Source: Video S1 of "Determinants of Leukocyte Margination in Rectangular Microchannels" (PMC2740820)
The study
The authors pump human blood through transparent PDMS microchannels of rectangular cross-section and measure how often white blood cells (WBCs) travel in contact with the channel side walls, while varying suspending medium, hematocrit, channel size and shape, and shear rate. There is no endothelium; the channels were flushed with PEG-silane.

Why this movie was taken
It illustrates the imaging used in the straight-channel experiments. Bright field and fluorescence are combined so that red blood cells (RBCs), channel walls and WBCs are seen together. WBCs are labelled with the fluorescent dye CFSE and appear bright; RBCs are unlabelled. It is a single greyscale view of a 50 µm wide channel, 20x objective, RBC hematocrit 20%. Channels were 10 µm deep, in arrays of ten parallel channels 5 mm long, fed by a syringe pump. The suspending medium, position along the channel and frame rate are not stated for this movie; there is no clock or scale bar, but the channel width gives the scale. About half of the frames are duplicates.

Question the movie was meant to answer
Where across the channel width do the labelled WBCs travel as blood flows through?

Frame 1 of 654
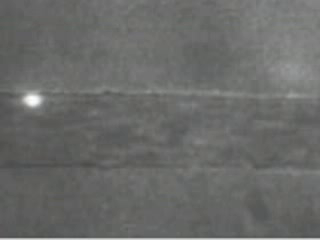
A suspension of human blood cells is being driven through a channel 50 µm wide and only 10 µm deep, and one CFSE-labelled white cell is in view, apparently travelling or resting against a side wall. Its centre lies about 5 µm from that wall, roughly one leukocyte radius, so its edge is at or very near the wall; fluorescence glare blurs the exact gap. The unlabelled red cells, a fifth of the volume, appear only as faint, lengthwise streaky texture between the walls, and individual cells cannot be resolved.

In microvessels, deformable red cells drift away from walls and crowd the faster core, leaving a cell-poor layer at the edge. Collisions with them push the larger, rounder, stiffer white cells outward. This margination brings leukocytes within reach of endothelial selectins, the step before rolling and capture. Here there is no endothelium and the walls are PEG-silane treated, so wall contact should reflect mainly flow and cell collisions rather than specific adhesion. Because a leukocyte nearly fills the depth, its position across the width is the main freedom left, and that is what the movie tests.

One cell at the wall fits margination, but a single frame shows neither its speed nor how it arrived, and one cell cannot establish a preference.

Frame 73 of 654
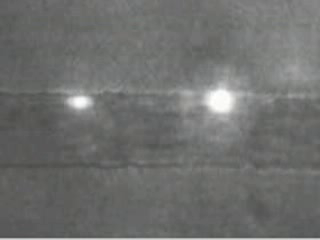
White cells are carried along the side wall in succession, but the wall can detain them. The first leukocyte travels, then is nearly held at a small recess in the wall, creeping only about 2 µm in 10 movie frames with its centre roughly 2 µm closer to the wall than before. It is then released and moves on at about 14 µm per two frames. Red-cell texture elsewhere kept streaming during the hold, so the flow had not stopped. A later, intensely labelled leukocyte also slows at this recess, so a mechanical snag there is probable, although nonspecific sticking is not excluded.

Not every leukocyte is marginated. One enters about 18 µm from the wall, drifts outward to roughly 14–15 µm, and overtakes the released cell on its inner side, at about 22–24 µm per two frames. Its streamwise stretching is probably motion blur in faster fluid rather than deformation. The intensely labelled cell is now downstream of the recess, about 4–5 µm from the wall, and a dimmer one follows close to the same wall. No leukocyte was seen at the opposite wall, an asymmetry this small sample cannot explain.

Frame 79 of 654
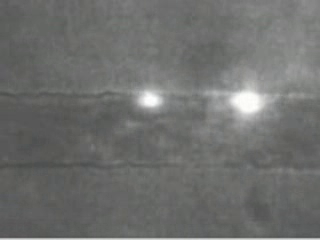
The two wall-travelling leukocytes are moving at different speeds, and the trailing one is catching up. The dimmer follower advances about 48 µm, while the intensely labelled leader covers only about 18 µm, so their centre-to-centre separation shrinks from roughly 97 to 67 µm. The leader nearly stalls midway, then moves on without leaving the wall. It looks round while slow and longer along the flow once it speeds up, which supports motion blur over deformation.

The leader's lag comes from the stall itself rather than from steadily higher drag, because both cells had been moving at about 17 µm per two frames just before. The follower never slows, so the flow did not pause. A brief nonspecific contact, with the side wall or with the floor or roof of this shallow channel, could explain the stall. So could a local irregularity in the wall, but this place is about 90 µm beyond the recess where earlier cells hesitated. Selectin-mediated rolling is unlikely without endothelium. Both cells' centres remain about 4–6 µm from the wall, so unequal speed has not displaced either one inward.

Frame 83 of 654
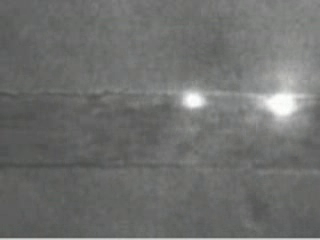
The leader is recovering from its stall, and both leukocytes are now carried smoothly along the same wall. The follower advances about 30 µm and the leader about 24 µm, so their centre-to-centre separation closes only from roughly 67 to 61 µm. Both cells share the same clock, so this ratio holds despite the duplicate frames.

The quick recovery favours a transient snag, on the wall, floor or roof, or a disturbance by passing red cells, over a lasting difference in how tightly the cells fit. The leader's steps have risen from about 3 to 7 and now 12 µm per two frames, and it matched its follower before the stall, so its remaining lag of about 20% is probably the end of the recovery.

Neither leukocyte clearly leaves the wall. The leader's centre lies about 6 µm from it, a change too small to call inward migration. Resuming motion also argues against firm adhesion, consistent with margination maintained by flow.

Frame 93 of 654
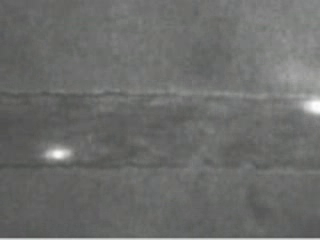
Both side walls of the channel now have a leukocyte travelling near them. As the leader leaves the field, a third CFSE-labelled cell enters along the opposite side, its centre about 8–9 µm from that wall. This corrects my impression that white cells used only one wall, although this newcomer is near the wall rather than clearly touching it.

Over the last step where both can be followed, the newcomer advances about 23 µm against roughly 18–20 µm for the follower. That fits its position farther from a wall, where the fluid moves faster. The follower itself has sped up from about 15 to 20 µm per two frames while its centre shifted from about 4 to 5–6 µm from its wall. The inward shift is close to measurement error, and the red-cell texture in midstream also appears to quicken, so faster flow probably explains much of the gain.

Before the leader left, its separation from the follower held near 60 µm, so its lag did not persist, as expected once a brief snag is over.

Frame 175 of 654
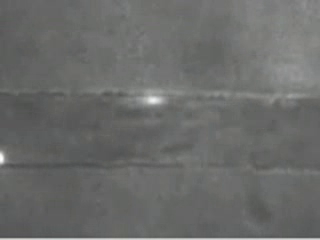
Leukocytes are now travelling along both side walls. The newcomer of the last note crossed the view about 9–12 µm from its wall, swinging slightly inward and back, so it stayed just off that wall. After a gap, two more entered, one per wall, centres about 4 and 5–6 µm from them. Over 18 movie frames they advance about 141 and 160 µm, and the second goes from roughly 13 µm behind to 6 µm ahead. On the way it moves inward to about 8 µm from its wall and returns to about 5 µm, a short excursion that did not end its margination. Its small speed advantage fits slightly faster fluid away from the wall, though cell size or depth could also contribute.

After another gap, two leukocytes again occupy opposite walls, about 4 and 5 µm away. The dimmer one moves on and may be smaller or carry less dye; the other has barely entered and hardly advances. Repeated use of both walls fits margination as a symmetric effect, probably driven by red-cell collisions, and weakens a one-wall bias. Arrivals are irregular, so this is not yet a fair count.

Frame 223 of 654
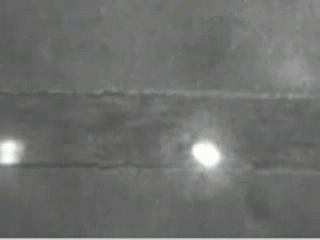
One leukocyte is held at the side wall until a second one reaches it, and the two are then carried off together. While its counterpart at the opposite wall is swept about 85 µm in 8 movie frames and red cells keep streaming, the held cell creeps only about 4 µm in 24. A second, brightly labelled leukocyte then arrives on its inner side; the two lie side by side across the flow and both move off. Contact probably dislodged the held cell, though it had begun to creep just before.

So long a hold suggests nonspecific sticking or a snag on the wall, since there are no endothelial selectins here. Flow alone, my earlier reading of wall residence, is therefore incomplete.

The inner cell pulls ahead until the centres are about 24 µm apart, too far for a rigid doublet. It then nearly stops, its centre about 8–10 µm from the side wall, and the wall-side cell catches up and merges with it into one broad, tilted body. That leader is off the wall, so it may have snagged on the floor or roof only 10 µm apart. Red cells elsewhere keep moving. Another two-lobed body now enters along the same wall.

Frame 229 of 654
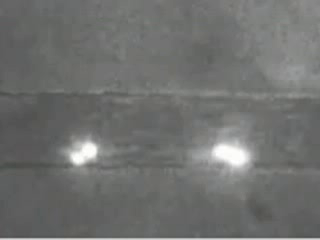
The two-lobed newcomer now looks like two leukocytes travelling together, one about 5 µm from the wall and the other about 11–12 µm. Frame blending of one cell moving along the flow would not place its lobes at different wall distances. They enter nearly side by side across the flow; then the outer cell pulls ahead, advancing about 49 µm against 35 µm for its partner, as wall shear predicts. Their centres separate to roughly 16 µm, so they are not a rigid doublet. The outer cell then slows and the gap falls to about 10 µm. This repeats what the first pair did. A flexible adhesive link might restrain the outer cell, but drag on the floor or roof, red-cell collisions or wakes could do the same.

Farther downstream, the released pair creeps about 5 µm, then moves on about 12 µm just as that outer cell slows, so a pump-wide pulse is unlikely. It lengthens along the flow with its downstream end still nearest the wall. Its tilt becomes shallower, whereas wall shear should steepen it, so this is not simple tumbling. The groups have closed from about 136 to 101 µm without touching.

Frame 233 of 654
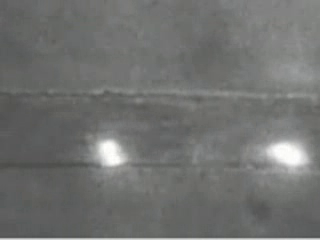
The trailing leukocytes have drawn tightly together and swapped order while staying by the side wall. Their lobes merge into one oblique body whose downstream end points into the channel; one step later the downstream end lies against the wall. The wall-side cell probably slipped ahead beneath its slowed partner: the tilt had already been steepening as it caught up, and this keeps each cell at its own distance from the wall, about 5 and 10 µm. Shear rotating the pair forward would turn it the other way and needs more than 90° in one step, which is less likely but not excluded. Something was holding the outer cell back, perhaps contact with the floor or roof, or red cells. Closeness through the turn could mean a loose adhesive link, but crowding would look alike.

The released pair meanwhile moves freely again, advancing about 19 and then 20 µm while the trailing pair covers about 6 and then 12 µm. The gap reopens from roughly 101 to 123 µm, so the earlier closing was temporary. The released pair keeps nearly the same tilt over 40 µm, so it now moves as a compact body rather than visibly tumbling. Both groups' centres remain about 9–10 µm from the wall.

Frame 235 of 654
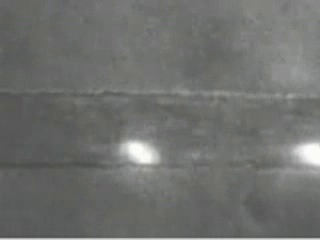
The trailing leukocytes have been picked up by the flow as one compact body without leaving the wall. They advance about 21 µm, up from 6 and then 12 µm in the two preceding steps. The released pair, now partly out of view, moves about 20 µm judged by its upstream edge, so the gap has stopped widening. The slowdown was therefore temporary; recovery probably followed loss of a weak surface contact or a change in how red cells pushed the cells.

The body now lies closer to the flow direction, its downstream end still nearest the wall. Faster fluid farther from the wall should carry the outer end forward and make this tilt steeper, not shallower, so shear tumbling does not explain the change. It fits the wall-side cell still edging ahead, and motion blur at higher speed probably accounts for part of the lengthening. The two leukocytes remain too merged to distinguish adhesion from close crowding. The body's centre stays about 9 µm from the wall, so speeding up has not carried it inward.

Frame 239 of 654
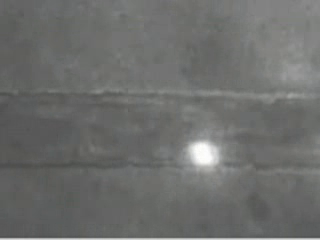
The trailing leukocytes are still being carried smoothly along the wall, and their body has become nearly round in outline. It advances about 24 and then 20 µm in successive distinct images, close to its previous step, so it has not visibly snagged again. The released pair has left the view ahead of it.

The trailing body shortens along the flow, glare included, but hardly widens across it. Inside the glare, its intensely fluorescent centre is still elongated and now stands more steeply across the flow, with the outer end swinging forward. That is the direction in which wall shear turns a pair, so slow tumbling may be starting, although one change of tilt is weak evidence. Tighter packing or less motion blur could also round the outline, though the 10 µm depth leaves little room to stack two leukocytes. The outline alone neither proves nor excludes adhesion.

The body's centre stays about 8–9 µm from the wall with its edge at or near it, so margination survives the change in shape.

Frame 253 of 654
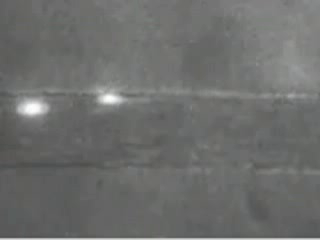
The two trailing leukocytes turn as one body while they are carried out of view, advancing about 22–24 µm per two frames without another hold, their centre still about 8–9 µm from the wall. The outer end swings forward until the body stands across the flow and then leads. This is how shear near a wall tumbles a pair that stays together. A link between the cells is therefore more plausible than before, although close crowding for so short a run is not excluded.

Traffic now shifts to the opposite side. A small-looking leukocyte enters with its centre about 4 µm from that wall and holds this distance for roughly 75 µm, consistent with sliding or rolling in contact. Its narrow signal suggests a smaller cell, perhaps a lymphocyte, though weaker dye would also shrink the glare.

A second cell follows about 10 µm from the wall, probably separated from it by a few micrometres of fluid and perhaps red cells. Its leading edge advances about 25 µm while the wall cell covers about 19 µm, as wall shear predicts. It is near the wall but probably not marginated by the contact criterion, and whether collisions later push it outward is not yet visible.

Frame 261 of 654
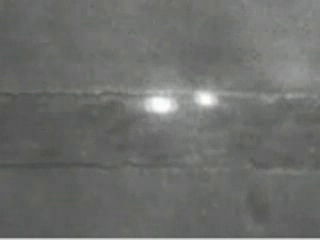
The faster leukocyte is shifting outward toward the wall as it catches the wall-travelling cell, the first lateral approach we can follow in one cell. Its centre goes from about 10 to 8 and then 7 µm from the wall, with most of the shift early. Its edge is now near the wall, although glare hides whether they touch. A push from red cells is probably responsible, but they remain unresolved, and one short drift cannot show that the cell will stay marginated.

The leader holds at about 4 µm. The follower advances about 45 µm in each of two steps against 35 and then 32 µm, so their separation falls from roughly 55 to 32 µm. Its relative speed does not drop as it nears the wall, so distance from the wall alone does not set the difference; the leader may have closer wall contact or lie at a slower depth.

The leader now looks broader and rounder, which weakens my suggestion that it is a small lymphocyte; motion blur or focus probably contributed to its earlier narrow shape.

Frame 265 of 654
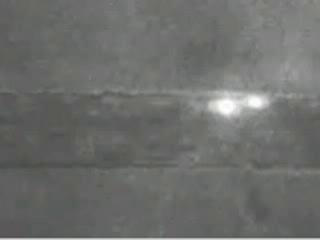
The faster leukocyte is still catching the wall-travelling cell, but its outward approach has stalled. Its centre stays about 8 µm from the wall, so the earlier inference of a drift toward contact now looks like a brief nudge, probably from red cells, that left it just off the wall.

The follower advances about 23 µm in each of two steps and the leader about 16 and then 19 µm, so their centre spacing falls from roughly 32 to 25 to 20 µm. The slower closing could mean that the leader is being pushed by fluid squeezed ahead of the follower, but it is close to measurement error. At 20 µm, more than a typical leukocyte diameter, the cells probably do not touch; the faint bridge between them is likely fluorescence glare.

Their lateral offset is only about 4 µm, too little for the follower to pass freely. If it keeps gaining, it should push the leader or be deflected inward.

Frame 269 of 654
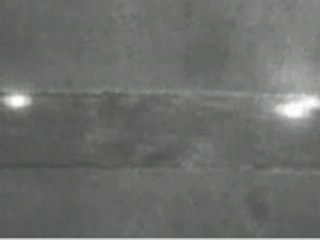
The faster leukocyte has closed further on the wall-travelling cell and is starting to draw along its inner side, still behind it. It advances about 23 and then 24 µm while the leader, now partly leaving the view, covers about 20 and 19 µm, so their centre spacing falls from roughly 21 to 19 to 15 µm. Their signals merge, but at this spacing glare could do that without contact.

The follower's centre moves inward by only 1–2 µm, to about 8–10 µm from the wall, while the leader stays near 5 µm. This small shift is close to measurement error, but it is in the direction expected if the wall cell blocks its lane. The leader does not clearly speed up, which favours sideways deflection over pushing. Crowding among leukocytes may therefore briefly oppose margination, although a red-cell nudge is not excluded.

A third leukocyte enters about 5–6 µm from the same wall, its leading edge advancing about 18 µm, close to the leader's pace at a similar wall distance. The wall lane refills quickly, although arrivals remain clustered.

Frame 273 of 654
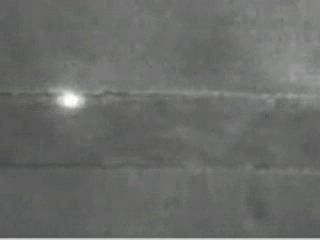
The third leukocyte now has the side wall to itself and is carried along it steadily. It advances about 19 and then 17 µm, its centre staying 5–6 µm from the wall, so its edge is at or very near the wall. It neither snags nor drifts inward, as expected for a cell held outward by flow rather than by adhesion. Uniform CFSE labelling cannot show whether it rolls or slides.

With no labelled neighbour nearby, this cell is a rough control for the earlier encounter. It moves about as fast as the leader did while being overtaken, so the leader's pace needed no push from behind, which supports sideways deflection of its follower.

That follower leaves still about 10 µm from the wall, its upstream edge advancing about 22 µm, so it was not clearly slowed by the encounter. The leader is already out of view, so whether the follower passed it or later returned to the wall remains unknown.

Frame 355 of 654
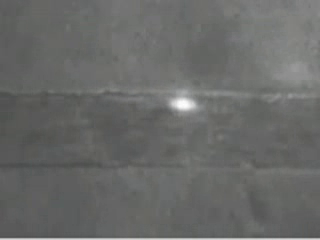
Leukocytes continue to travel almost entirely near the two side walls, and two of them shift outward. The solitary cell crosses the view at the pace of the last note, about 125 µm in 14 movie frames, its centre still close to the wall, so it met no lasting snag. Three leukocytes then pass along the opposite wall and a faint one along the first. After a gap, another appears about 6–7 µm from the first wall.

The first and last of the three opposite-wall cells move from about 8 to 5 µm from their wall while travelling roughly 100 µm. The shift is gradual in both, so it looks real: margination is still being completed or renewed here, probably by red-cell nudges. In simulations, red cells overtaking a leukocyte supply such a wallward force [PMC4208634].

Speed differs only modestly. The faint cell, about 4 µm out, covers about 105–115 µm in 14 frames, and the three opposite-wall cells, at 5–8 µm, about 135–140 µm. Faster fluid off the wall probably contributes, though the outward-moving cells hardly slow. The faint cell may be small, letting its centre lie closer to the wall, or weakly labelled. No leukocyte appears in the core.

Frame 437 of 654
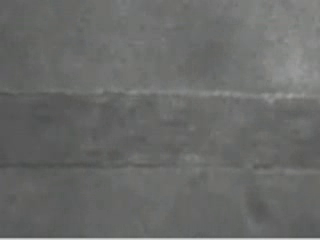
The side walls shed their leukocytes and then stand empty for most of this interval, so no labelled cell stays attached. The cell near the wall leaves view without a lasting hold. After a gap, another enters along the same wall, its centre about 4 µm out, advances roughly 8 µm per movie frame at an almost unchanged distance, and is gone by the end. Its pace, about 115 µm in 14 frames, is close to that of the faint wall cell in the last note. This cell is bright, so faintness was not what set that pace; closeness to the wall remains a simpler explanation.

The gaps probably reflect leukocyte scarcity rather than lost margination: the field holds only about 0.1 nl, so normal blood counts would put one cell or fewer in it on average. No labelled cell crosses the core during the gaps either, so leukocytes have not simply moved to midstream. Red cells flow throughout, their texture in midstream moving about 20 µm per two frames, somewhat faster than the wall cell's 16.

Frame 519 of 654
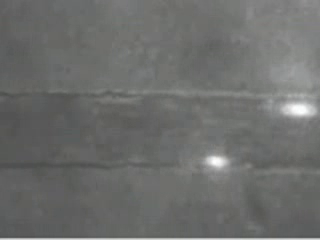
A leukocyte travelling along one side wall is carried inward. After the walls stay empty of labelled cells for most of the interval, two leukocytes arrive almost abreast, one along each wall, with centres about 5–6 and 5 µm out. The first ends about 8–9 µm from its wall after advancing roughly 190 µm in 14 movie frames, with most of the inward shift late, while its counterpart stays 4–5 µm out and covers about 138 µm. Wall position is therefore not permanent, although this may be a brief excursion.

The inward cell was already faster while both were about 5 µm from their walls, so its shift cannot be the whole reason; depth in the channel or cell size may also differ. A red-cell collision or hydrodynamic lift probably moved it, but neither can be resolved.

The wall-holding cell is also faster than the wall cell of the last note, which covered about 115 µm in 14 frames at a similar distance. The red cells have sped up too, from about 20 to 25–28 µm per two frames in midstream, so faster flow explains that difference without any change in wall contact.

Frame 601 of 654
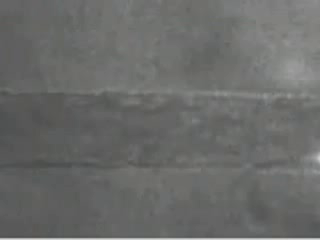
A leukocyte migrates outward to the wall while following another along it. The previous two cells are soon gone, so the inward-shifted cell's later path stays unknown; the walls then hold no CFSE-labelled cell until two leukocytes enter along one side wall. The leader's centre stays about 5–6 µm from the wall, close enough for contact. The follower enters about 13 µm out and shifts steadily outward to about 8 µm over roughly 190 µm of travel. Several micrometres in one direction is too much for measurement error, so red-cell collisions have probably pushed it toward the wall.

The follower covers about 24 µm per two movie frames against 20 for the leader, so their centre spacing falls from nearly 60 to about 21 µm, but the leader leaves first without being overtaken. The remaining upstream edge belongs to the follower, still about 8 µm out. Moving outward did not clearly slow it, so its distance from the wall alone does not set its speed. No lasting adhesion appears, and the arrivals remain clustered between cell-free stretches.

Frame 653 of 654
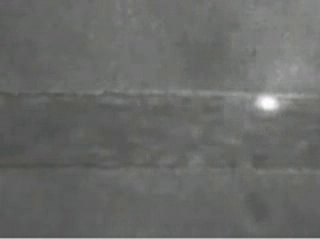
The last leukocyte in the movie travels along the side wall opposite the previous pair, and it does so alone. After the final cell of that pair leaves, both walls and the core stay empty of CFSE-labelled cells until this one enters. Its centre then stays about 4–6 µm from the wall while it advances steadily at about 16 µm per two movie frames, so I see no snag. The red-cell texture in midstream moves only slightly faster, about 18 µm. With no labelled neighbour beside it, crowding by other leukocytes is not needed to keep it there; red-cell collisions are the likelier cause, though still unresolved.

Across the movie, leukocytes travel mostly near both side walls, usually moving, with occasional stalls and both inward and outward shifts. This fits flow-driven, reversible margination without endothelial adhesion. The sample is small, and without a comparison at another hematocrit the movie cannot show that red cells cause the pattern.

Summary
Blood flow carries leukocytes mainly along the channel's two side walls. In other work, red cells move toward the core and, as they overtake a leukocyte, push it outward [PMC4208634]. Red cells are probably doing this here: their midstream texture moves about 16–28 µm per two frames, mostly somewhat faster than wall leukocytes at about 14–21, but single collisions are not resolved. Frame numbers serve as times because the frame rate is unknown.

Between frames 1 and 73 one leukocyte is held at a wall recess and released, another slows there, and a cell farther in overtakes the first. By frame 93 both sides carry leukocytes. Between 169 and 203 a cell is held at a wall until a second reaches it and both move off; by 223 their leader has stalled and they have merged. From 223 to 245 a second pair separates, slows, merges and turns as one body. From 253 to 269 a faster cell catches a wall cell. Around 285–330 two cells shift outward, by 519 one has moved inward, and from 583 to 599 another moves outward. At 653 a lone cell still travels by the wall. No lasting adhesion is seen.

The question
Leukocytes travel mostly near the side walls. Of about 26 labelled cells, about 14 use one side and 12 the other, and roughly 21 keep their centres mostly within 8 µm of a wall. An even spread across the reachable width would put only about a fifth there. A few travel 8–13 µm out and one about 14–19 µm (frames 27–45). None comes close to the midline. Many centres lie 4–6 µm out, close enough for contact, but contact is neither universal nor permanent.

The movie answers clearly that the labelled cells favour the walls. All distinct images were searched, so visible core cells were not missed, though very dim ones could be. The sample is small, wall distances are good to about 1 µm, and glare hides the exact gap. With one hematocrit and no comparison, it does not show the cause.

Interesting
First, leukocytes stall although red cells keep streaming. Two slow at the same wall recess (frames 15–27 and 59–65), one is held for at least 24 frames at another place (169–199), and others stall elsewhere (73–79 and 213–227). A wall defect is likely for the first site, but other cells pass it freely, so size or stickiness must matter too. The off-wall stall at 213–227 may be contact with the floor or roof. I am confident of the stalls, less of their causes. Mapping stalls in deeper channels and with different coatings would separate them.

Second, two pairs enter side by side, the outer cell pulls ahead and slows, and the wall-side cell catches up (frames 203–223 and 223–233). The second pair then turns as one body in the direction of wall shear (237–245). A flexible adhesive link would explain this, but so would crowding behind a stalled cell. Confidence in a link is low to moderate. Two-colour labelling, integrin blockade or divalent-cation chelation would test it.

Third, leukocytes move both ways across the flow. Two shift outward by about 3 µm (285–330) and one by about 5 µm (583–599), while one shifts inward by about 3 µm (505–519) and another goes inward and returns (131–149). Margination here looks like a balance between outward pushes and inward excursions, with red-cell collisions the likely source of both. Confidence is fairly high in the 5 µm shift, moderate in the rest. Tracking many cells at high speed while varying hematocrit would test it.

